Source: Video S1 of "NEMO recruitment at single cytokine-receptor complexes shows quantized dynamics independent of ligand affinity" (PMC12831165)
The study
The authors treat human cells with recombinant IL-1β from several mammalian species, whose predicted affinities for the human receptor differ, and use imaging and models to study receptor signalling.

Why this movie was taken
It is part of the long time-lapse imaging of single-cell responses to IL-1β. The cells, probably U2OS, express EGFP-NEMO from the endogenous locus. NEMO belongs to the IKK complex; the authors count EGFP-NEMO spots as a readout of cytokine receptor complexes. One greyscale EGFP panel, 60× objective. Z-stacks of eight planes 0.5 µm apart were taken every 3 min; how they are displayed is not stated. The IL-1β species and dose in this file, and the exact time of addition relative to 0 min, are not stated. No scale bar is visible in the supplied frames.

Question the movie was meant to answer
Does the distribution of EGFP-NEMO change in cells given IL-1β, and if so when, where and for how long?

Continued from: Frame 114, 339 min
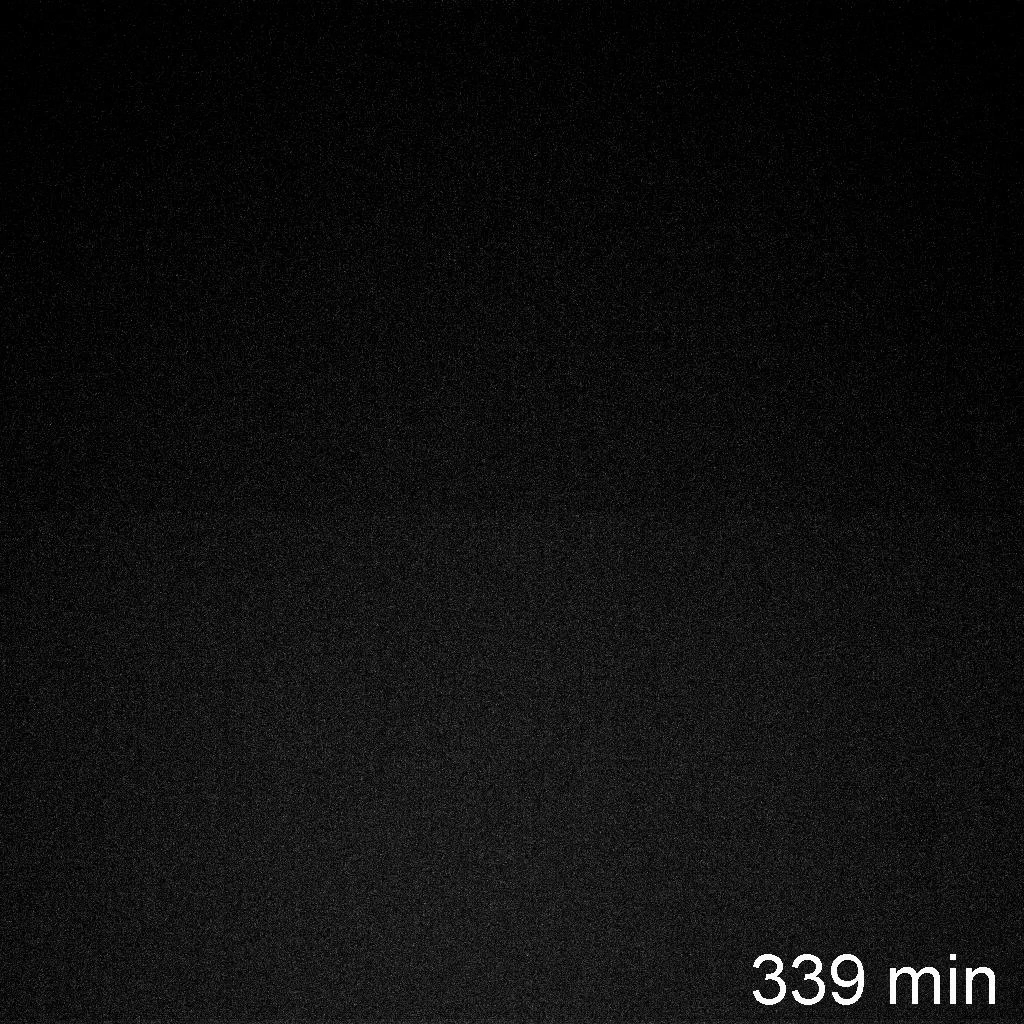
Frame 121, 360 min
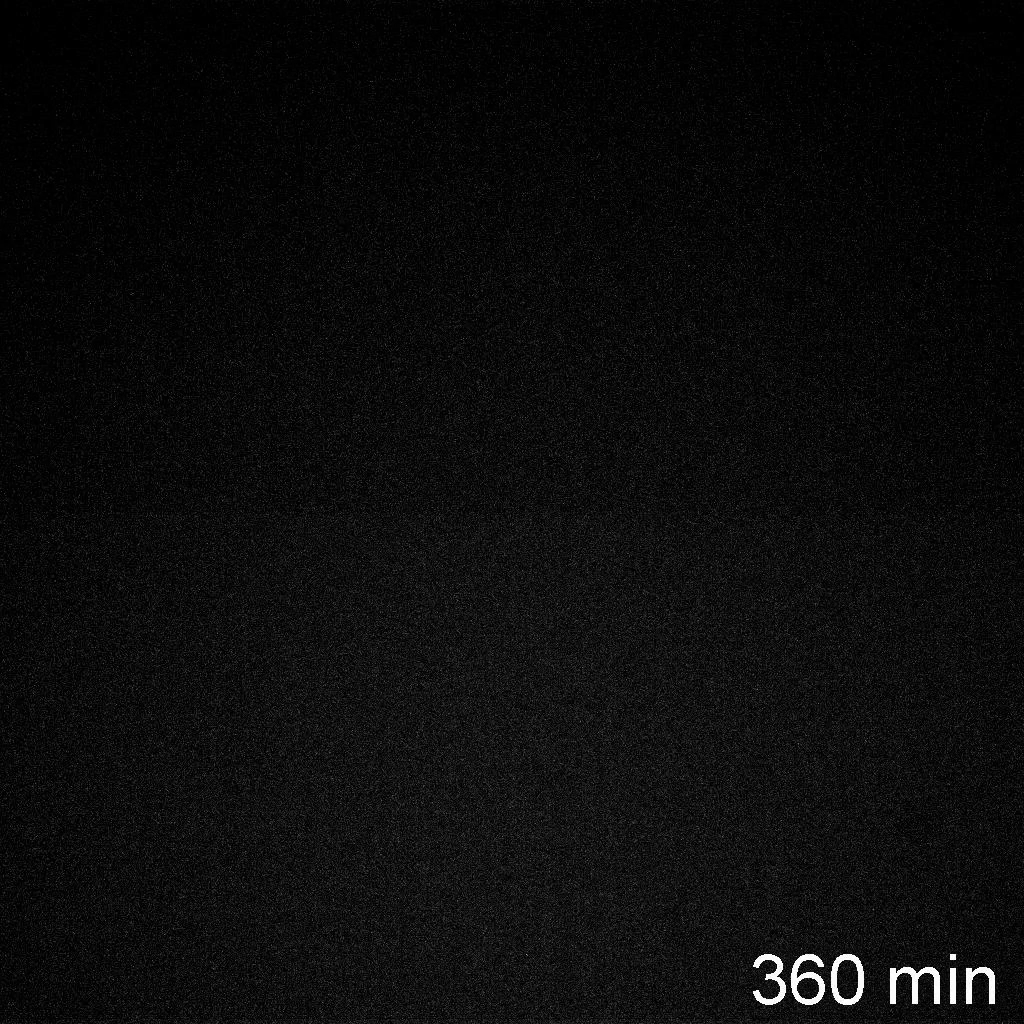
The cells stay unreadable to the end of the recording: between 339 and 360 min no nucleus, juxtanuclear cluster or NEMO spot returns. The broad glow only dims a little and settles toward an even, centred haze, so what remains is mostly background light rather than NEMO, and its fading says nothing about protein loss. A lasting focus failure remains the likeliest cause, but detachment or lysis after 327 min cannot be ruled out.

The movie's answer therefore rests on the first 327 min. NEMO moved from the cytosol into spots in one wave, starting between 6 and 9 min, near its maximum of about 1,200 spots from 15 to 27 min, halved by about 45 to 50 min and nearly gone by 135 min. NEMO was again diffuse and cytosolic after that, though the signal kept dimming slowly, probably through bleaching, so full recovery of the soluble pool is not shown. No second wave followed for the next three hours. That fits transient receptor assemblies followed by desensitisation or ligand exhaustion, which only restimulation or a direct measurement of receptors and ligand could separate.

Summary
NEMO, the regulatory subunit of the IKK complex, binds ubiquitin chains. From other work, IL-1β-bound receptors recruit MyD88, IRAKs and TRAF6, which build such chains, so NEMO gathers into spots at active complexes. At 0–6 min, NEMO is mostly cytosolic and the nuclei are dark. Between 6 and 9 min, dozens of spots appear in nearly every cell. The field holds about 1,000 spots by 12 min and about 1,200 from 15 to 27 min, close to the 20 min peak reported for IL-1 in U2OS EGFP-NEMO cells (PMC12334592). The cytosolic signal falls by roughly 10 to 25% in several cells, suggesting that scaffolds capture a modest share of soluble NEMO. Spots begin to decline at about 30 min, are near half at 45 min (about 650), about 200 at 90 min and nearly gone by 135 min. Likely causes are receptor loss, IRAK1 depletion, deubiquitinases and possibly A20, none imaged here. The cytosolic signal rebounds only slightly, and not in every cell, then dims slowly to the end. That decline is probably bleaching, though NEMO loss is possible, so full recovery of the pool is not shown. No second wave appears by 327 min; the cells are unreadable from 333 min.

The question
Yes: NEMO redistributes from the cytosol into spots in one wave. It starts between 6 and 9 min on the movie clock, stays near its maximum through about 27 min, and fades by 135 min. Spots occur throughout the cells, including over nuclei and near edges, fitting surface receptors, although one channel cannot place them in depth. The 0, 9, 15, 45, 90 and 135 min frames show this clearly; 225 and 327 min show the later quiet, though dimming could hide weak spots. The answer is partial because there is no untreated control, the addition time, species and dose are unknown, and the last half hour is lost.

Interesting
1. The lower central cell keeps its spots longest, about 70% of its peak at 45 min and half at 66 min, while the lower left region is down to little more than a third by 45 min. Cells may differ in receptor number, ligand capture or ubiquitin removal. I am fairly confident of the difference, not of its cause. Tracking many cells, then staining each for IL-1R1, IRAK1 and A20, would test it.

2. The juxtanuclear dots precede the wave, outlast it and travel with the nuclei; in the upper right cell they come to line the nuclear edge. They are probably lysosomes or late endosomes, either autofluorescent or holding NEMO. Their persistence is clear, their identity unknown. LAMP1 labelling and imaging of parental cells without EGFP would decide.

3. The upper left cell loses its thin outer margin within 3 min at 18, 63, 93, 123, 177 and 267 min, and diffuse signal refills the gap over tens of minutes each time. This is probably repeated retraction and respreading, and it explains the cell's blurred nucleus without NEMO entering it. The events are clear; their cause, and any link to cytokine, is unknown. A membrane marker, adhesion imaging and untreated cells would help.

4. Some spots form tight groups, as along the lower central cell's upper margin at 45 min. Receptors may collect at edges or cell contacts, or complexes may be gathering for endocytosis; a membrane fold could look similar. Confidence is low. Clathrin markers, TIRF imaging and dynamin inhibition would help.

